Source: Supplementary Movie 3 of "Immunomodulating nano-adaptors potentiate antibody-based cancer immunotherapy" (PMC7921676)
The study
The authors attach therapeutic antibodies to polystyrene nanoparticles through an anti-Fc antibody, and test how different antibody formats affect immune cells and tumor cells in culture and in mice.

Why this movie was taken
It is one of four movies of the same co-culture under different treatments. Mouse B16-F10 melanoma cells expressing mCherry (red) were plated at 5,000 per well and allowed to adhere; 50,000 stimulated mouse CD8+ T cells labeled with CellTrace Blue (blue) were then added. Annexin V-FITC in the medium (green) marks apoptotic cells. Here the treatment is a mixture of two kinds of nanoparticle, one carrying only anti-PD1 and the other only anti-PDL1 (each antibody 10 µg/mL). Single panel, imaged on a high-content system every 45 min for 48 h (65 frames). No clock or scale bar is visible in the two frames seen; scale not known.

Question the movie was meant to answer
How do the tumor cells and T cells behave over time under this treatment, and does Annexin V labeling change, when and on which cells?

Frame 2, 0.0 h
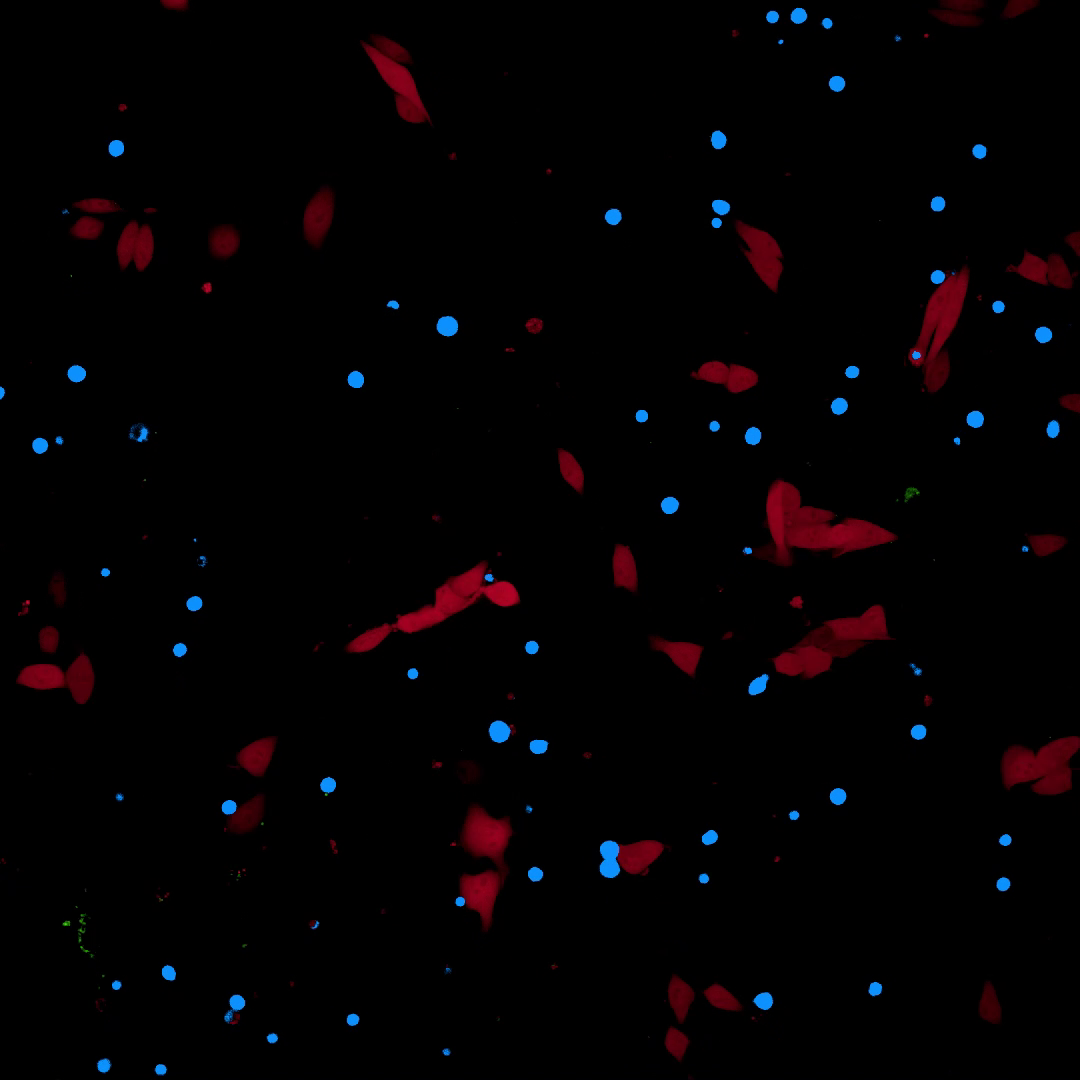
Activated CD8+ T cells meet adherent melanoma cells here, and the outcome depends on whether they make and hold contact. A T cell that recognises its target normally forms a synapse and releases perforin and granzymes. PD-L1 on the tumor cell, often raised by T-cell interferon-γ, can engage PD-1 and dampen this attack. The two nanoparticle types can block either side of that checkpoint, but neither carries both antibodies, so a single particle is not designed to bridge a T cell to a tumor cell. Annexin V will report phosphatidylserine exposed on dying cells, or inner-leaflet lipid reached after membrane rupture; it does not identify the killer.

At the start, the mCherry melanoma cells look healthy: they are spread, spindle-shaped or polygonal, single or in small groups, and without Annexin V. The CellTrace-labeled T cells are mostly round and dispersed, with the larger ones probably activated blasts. A few touch tumor cells, including two beside one melanoma cell, but one frame cannot separate synapses from chance landing. Fewer T cells are visible than the 10:1 seeding predicts, perhaps because many have not settled into focus. Annexin V marks only scattered fragments, probably pre-existing debris, giving a low apoptotic baseline.

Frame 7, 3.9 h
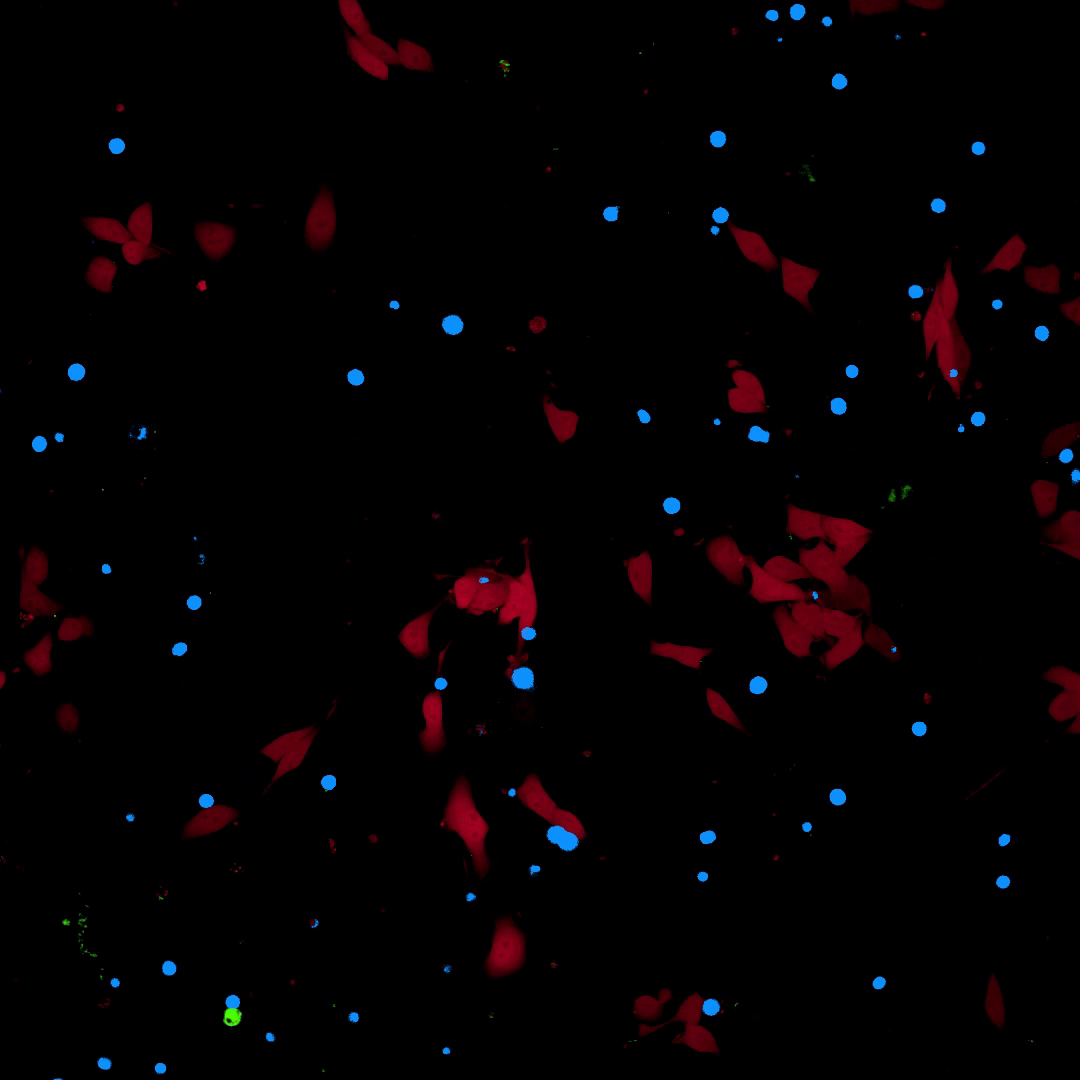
The melanoma cells tolerate the T cells so far: they keep migrating and regrouping, and none of the spread ones gains Annexin V. Two neighbouring tumor groups merge into a larger island, and a chain of cells folds into a compact cluster with long processes. One isolated cell is replaced by two by 3.1 h, probably a division whose rounding fell between frames.

Most T cells stay round and barely move, so many contacts arise when tumor cells crawl to them. The T-cell pair noted earlier stays on its melanoma partner throughout, travelling with it. That argues against chance landing and for adhesion, perhaps a synapse, but nearly four hours of contact has not visibly killed that cell. Recognition may be weak, or death may need more hits or time.

By 3.1 h Annexin V strongly labels one small round body beside a T cell. It already carried faint CellTrace and mCherry at the start, so it is probably a dying T cell or tumor remnant. Other Annexin V signals are fragments, one brightening and fading.

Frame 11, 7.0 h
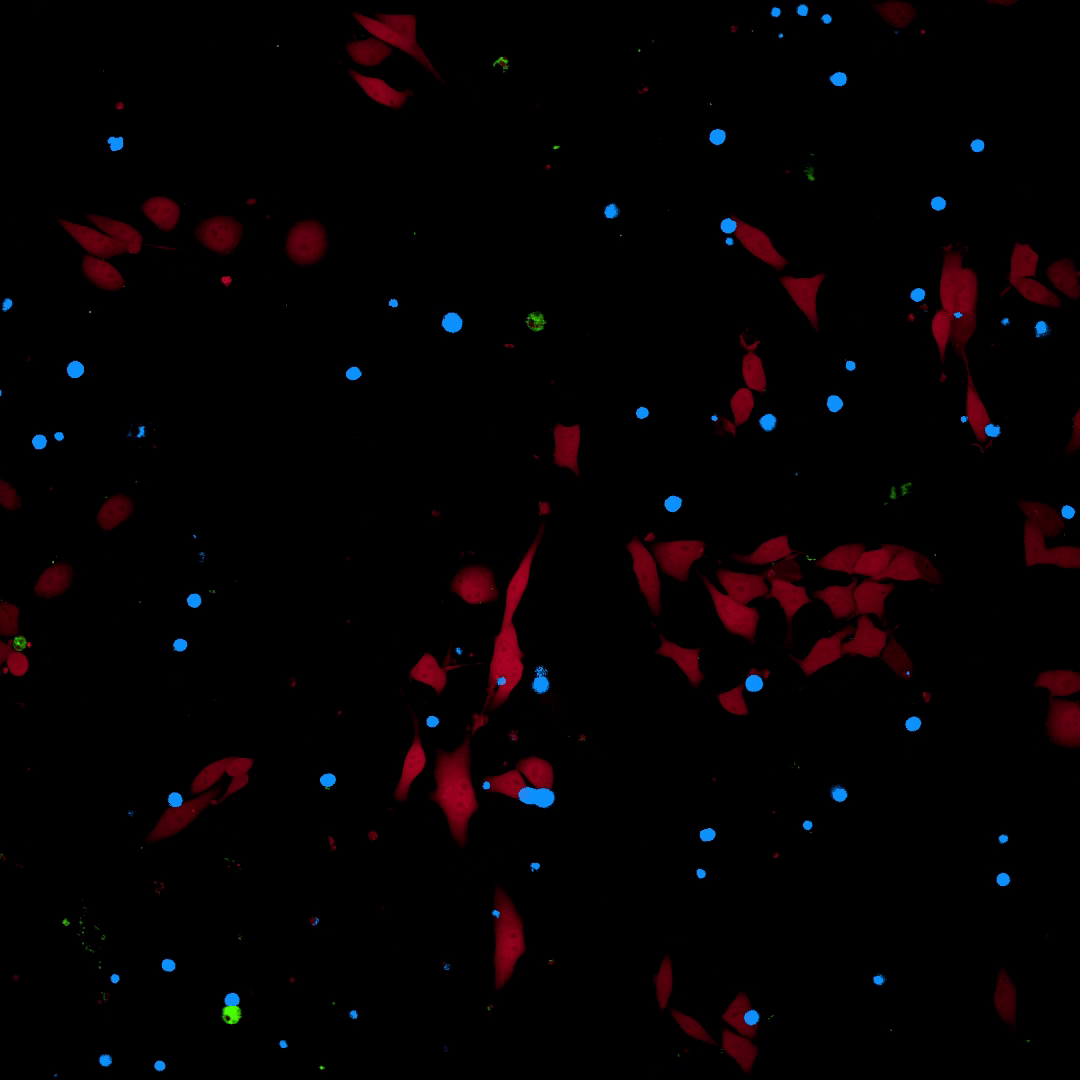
The melanoma cells still show no effective T-cell attack; their main activity is spreading and migration. The large island loosens into a looser sheet, most clearly between 6.2 and 7.0 h, and the compact cluster pulls apart into flattened and long spindle-shaped cells. None of these becomes Annexin V-positive.

Several T cells are carried along by moving tumor cells while unattached ones barely shift, which supports real adhesion. The T-cell pair now rides two melanoma cells. Their single partner had become two-lobed early on and is two separate cells by 5.4 h. It was no brighter in mCherry per area before than after, so division is likelier than two stacked neighbours sliding apart, though two cells side by side remain possible. Both stay spread after about seven hours, so holding contact is not enough here: antigen recognition or granule release may be weak, even if the checkpoint is blocked. In other work most single T-cell contacts with antigen-matched B16 cells were also survived (PMC8410835).

Annexin V newly labels two small bodies, one an existing mCherry remnant whose signal comes and goes, the other granular and beside tumor cells. Both are probably debris or remnants. A large T cell near the cluster frays and looks smaller by 7.0 h without Annexin V, so stress, shape change or focus all remain possible.

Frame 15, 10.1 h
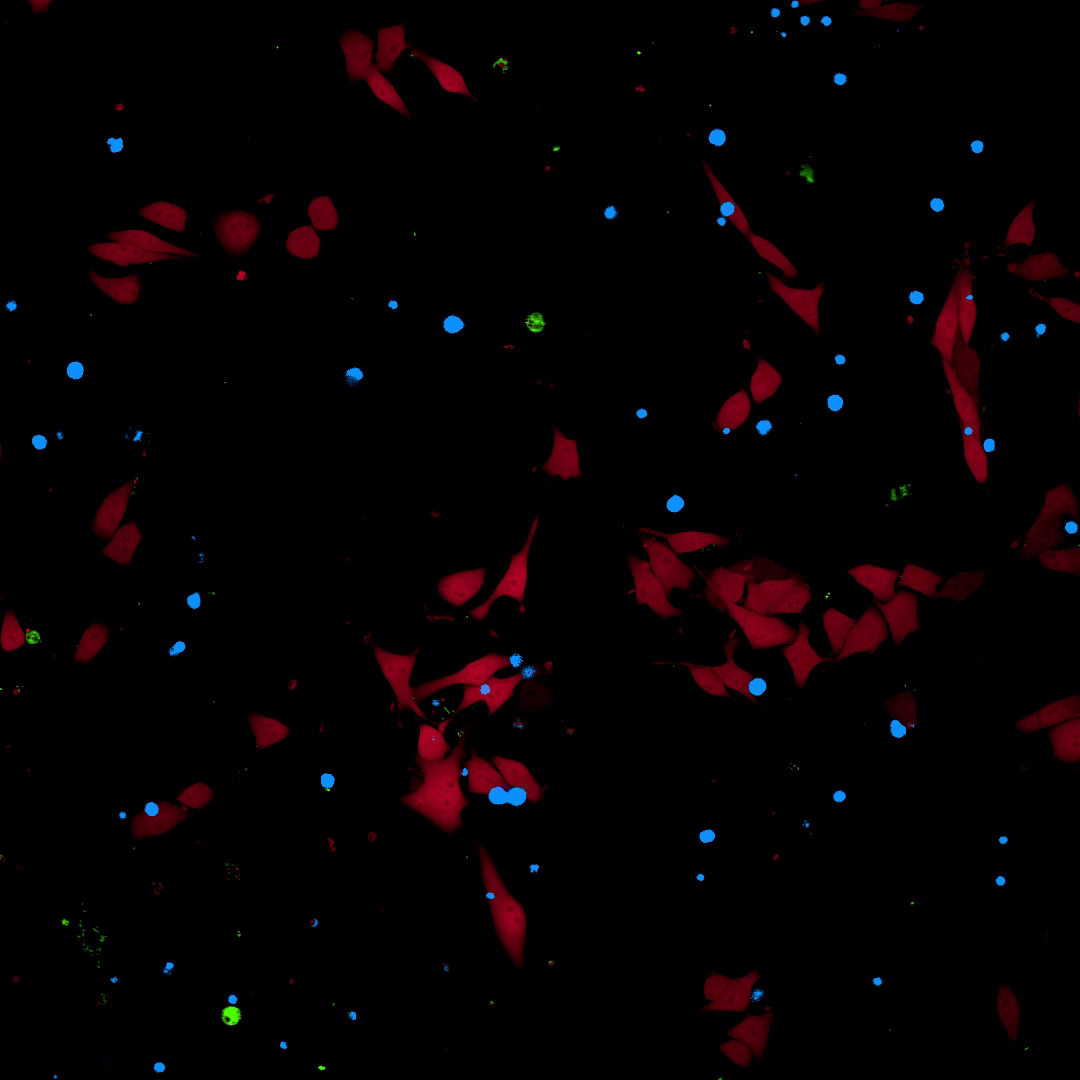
The melanoma cells are still growing rather than dying. One large, rounded tumor cell, probably in mitosis, becomes oval by 9.3 h and is two similar cells at 10.1 h, so division is the likeliest reading. A spindle-shaped cell carrying two T cells is also replaced by two in line, by division or by separation from an overlapping neighbour. No spread tumor cell gains Annexin V, and the T-cell pair still rides its two intact melanoma partners after ten hours.

The T cells look less well. The large frayed T cell shrinks into a granular body by 9.3 h without recovering, which makes focus alone less likely. Three others, including one touching the lowest tumor group, also break into speckled CellTrace by 10.1 h. This suggests T-cell deterioration, although without Annexin V apoptosis is unproven.

Thin Annexin V streaks appear from 8.5 h between tumor cells of the re-formed cluster, probably membrane debris or abandoned retraction fibres.

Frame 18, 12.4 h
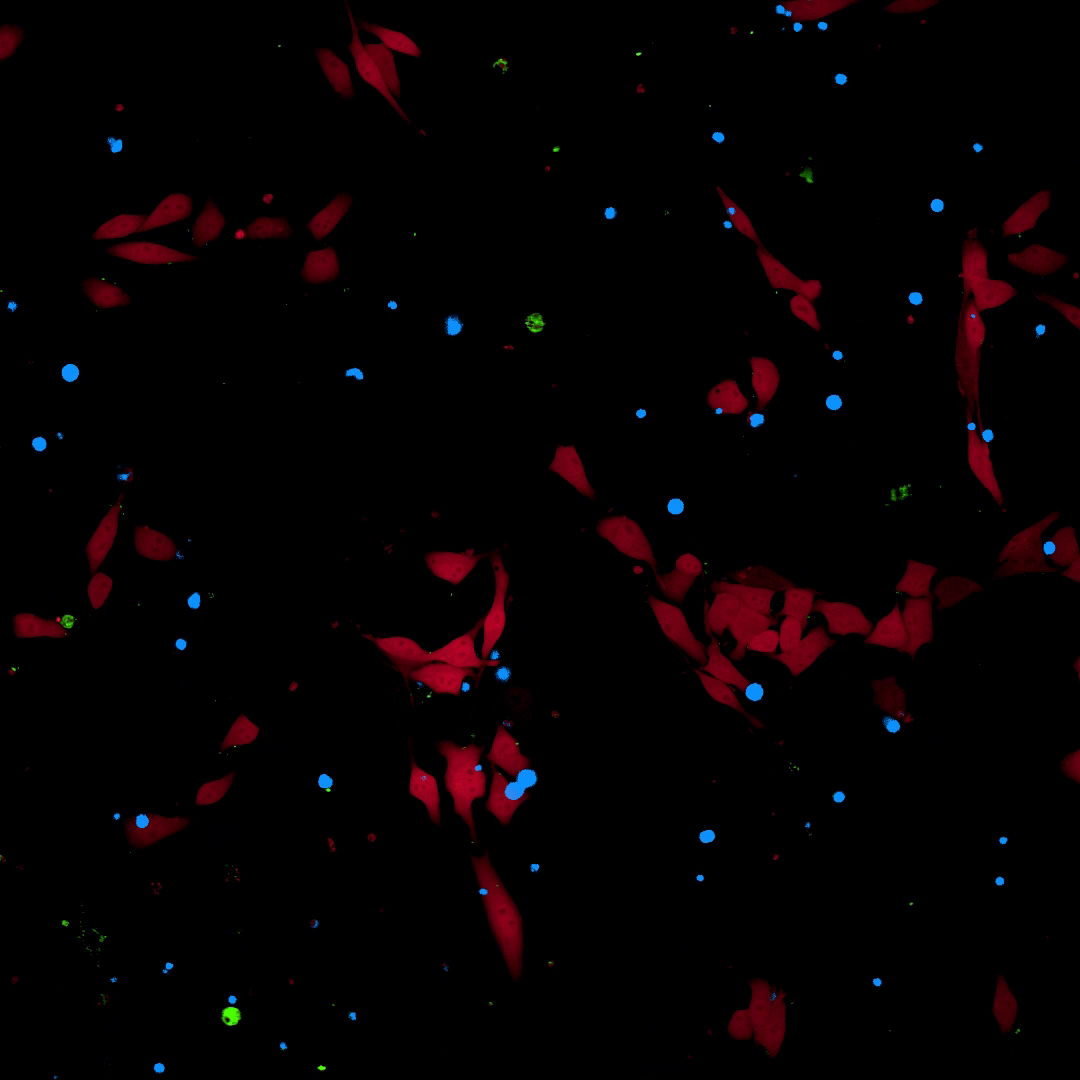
The melanoma cells continue to proliferate and migrate under this treatment. Another large, rounded tumor cell flattens by 10.8 h and is two smaller cells by 12.4 h, most likely a division, while the daughters of the previous one respread. In the central cluster, tumor cells separate into upper and lower groups. The big island compacts while its edge cells stream toward a formerly isolated neighbour. No spread tumor cell gains Annexin V, and the T-cell pair still holds intact partners after more than twelve hours.

T-cell decline is mixed. One large unattached T cell frays by 12.4 h, another shrinks to a crescent, and the one on the lowest tumor group fades to faint specks, all without Annexin V. However, beside the central cluster, where two T cells looked speckled at 10.1 h, a smooth, round one is present by 10.8 h; speckling alone was therefore weak evidence of deterioration.

One Annexin V-positive body travels with a migrating melanoma cell, so it is probably stuck to a healthy cell's surface.

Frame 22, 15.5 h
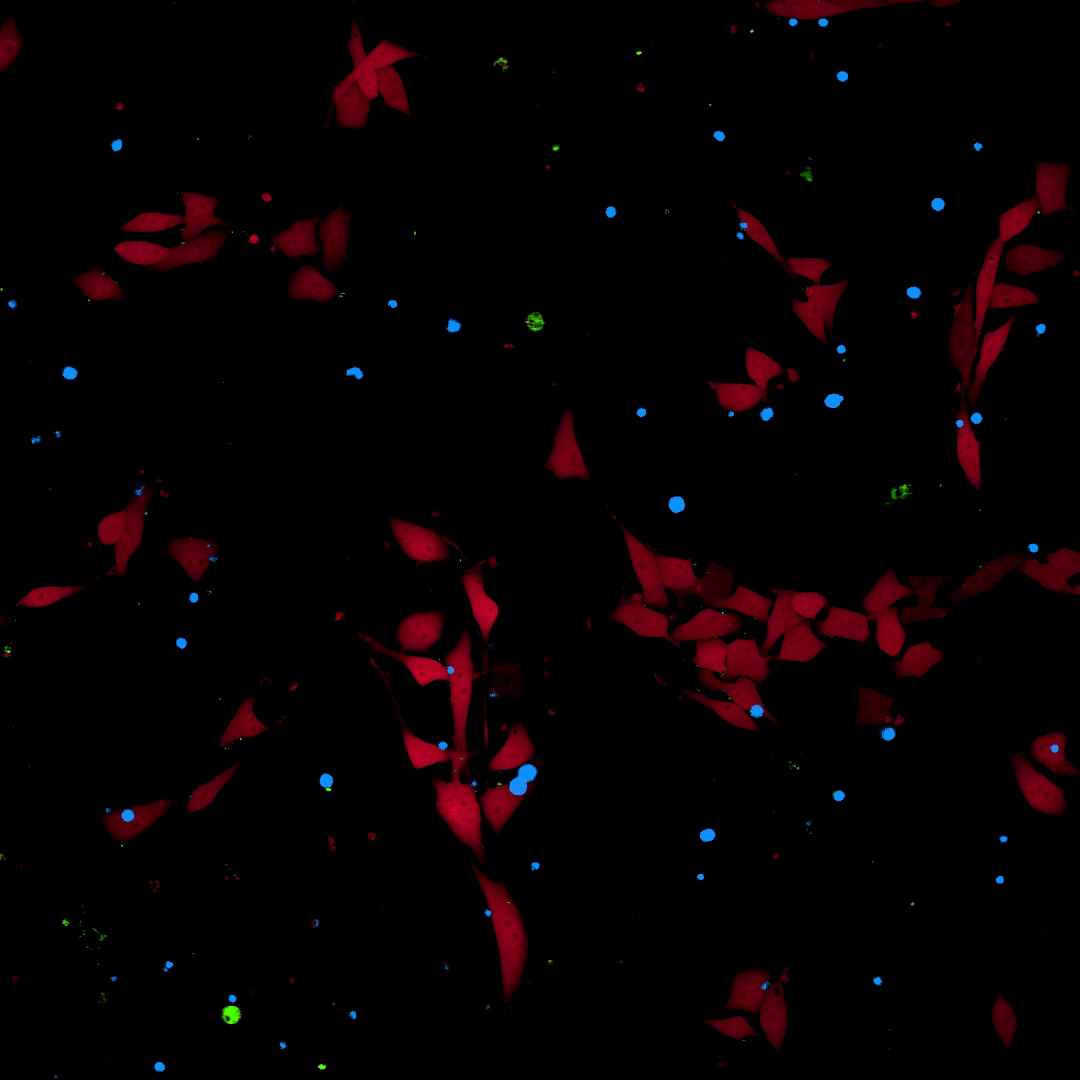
The melanoma cells keep spreading and moving without a visible killing response. The compact island loosens from 13.2 h into a gapped sheet of polygonal cells, so its bulky form was reversible crowding, and long cells re-bridge the central groups. One partner of the T-cell pair rounds at 13.2 h but respreads by 13.9 h without Annexin V; that looks like a shape change, not death. Both partners remain intact after 15 hours. The lowest group shows three cells instead of two by 13.9 h, from division or separation of overlapping cells.

T-cell loss continues. A smooth, unattached one is reduced to specks by 14.7 h, and the one beside the central cluster disappears between 13.2 and 13.9 h, by breakup, detachment or movement. The large T cell on the island shrinks. None of these gains Annexin V. However, a frayed T cell elsewhere becomes smooth again, so fraying alone does not mean death.

The Annexin V-positive body riding a melanoma cell is gone by 15.5 h, leaving that cell intact, which supports surface debris.

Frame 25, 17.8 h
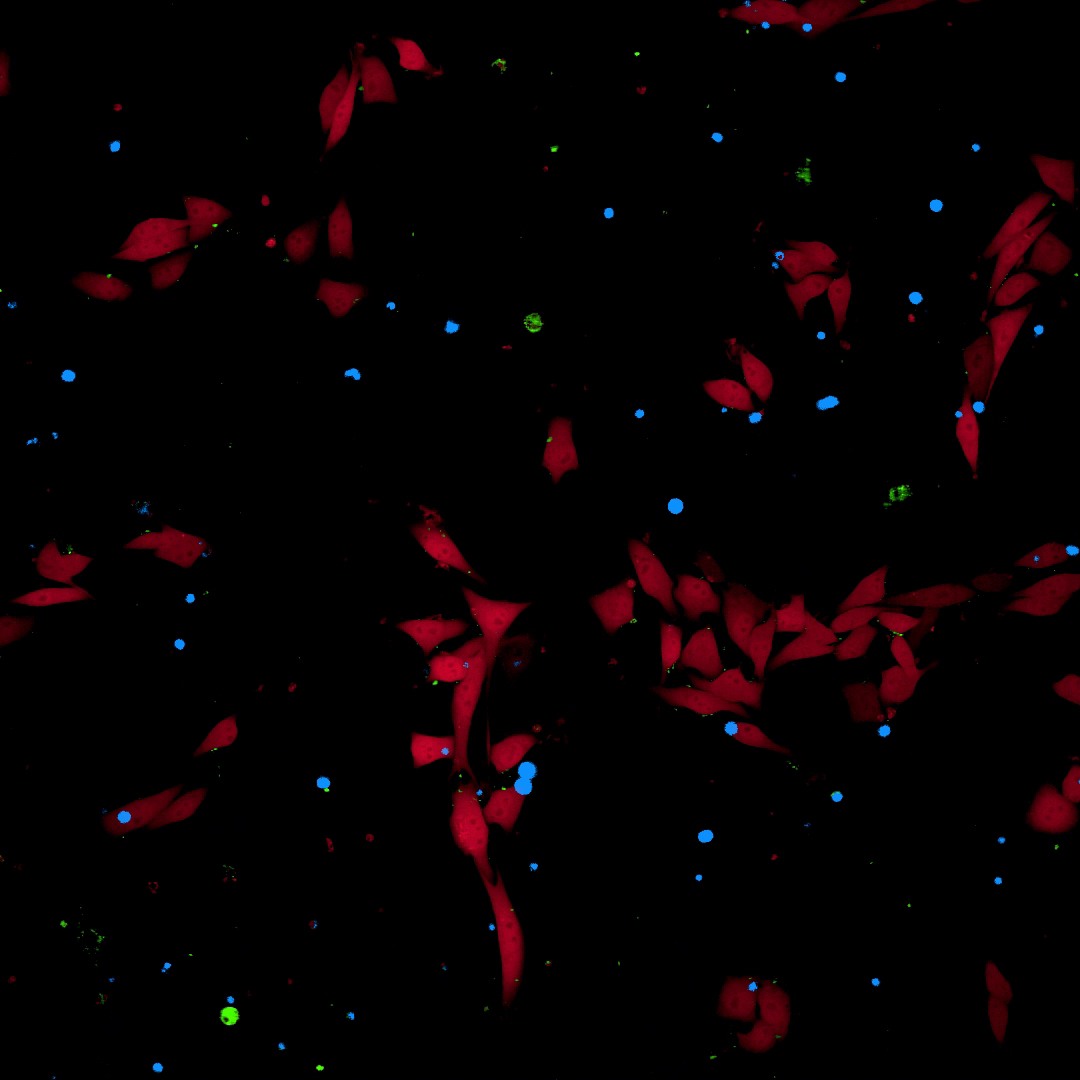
The melanoma cells are still proliferating, with no sign of killing after nearly 18 hours. The isolated spindle near the lowest group is replaced by two small rounded cells at 16.3 h that elongate in line by 17.8 h, most likely a division. Two rounded cells in the island at 16.3 h flatten by 17.0 h, perhaps new daughters. The island opens wider gaps, and the crossed upper group separates by 17.0 h. The T-cell pair keeps its intact partners.

Annexin V now dots the edges of more tumor cells, including the isolated one above the island, but only as discrete specks. These are probably picked-up debris or shed vesicles, since an apoptotic cell would normally label more extensively. An Annexin V body with an mCherry dot, resembling the one that left its carrier cell, sits on a neighbouring tumor cell at 17.0 h; that cell stays spread, again favouring debris passed between healthy cells.

One unattached T cell below the island carries an Annexin V speck on its edge. The speck has been there, varying in strength, since about 13 h while the T cell stayed round and bright, so stuck debris is likelier than death. The island's T cell dims, then is round and bright again at 17.8 h, so its earlier shrinkage was not reliable evidence of loss.

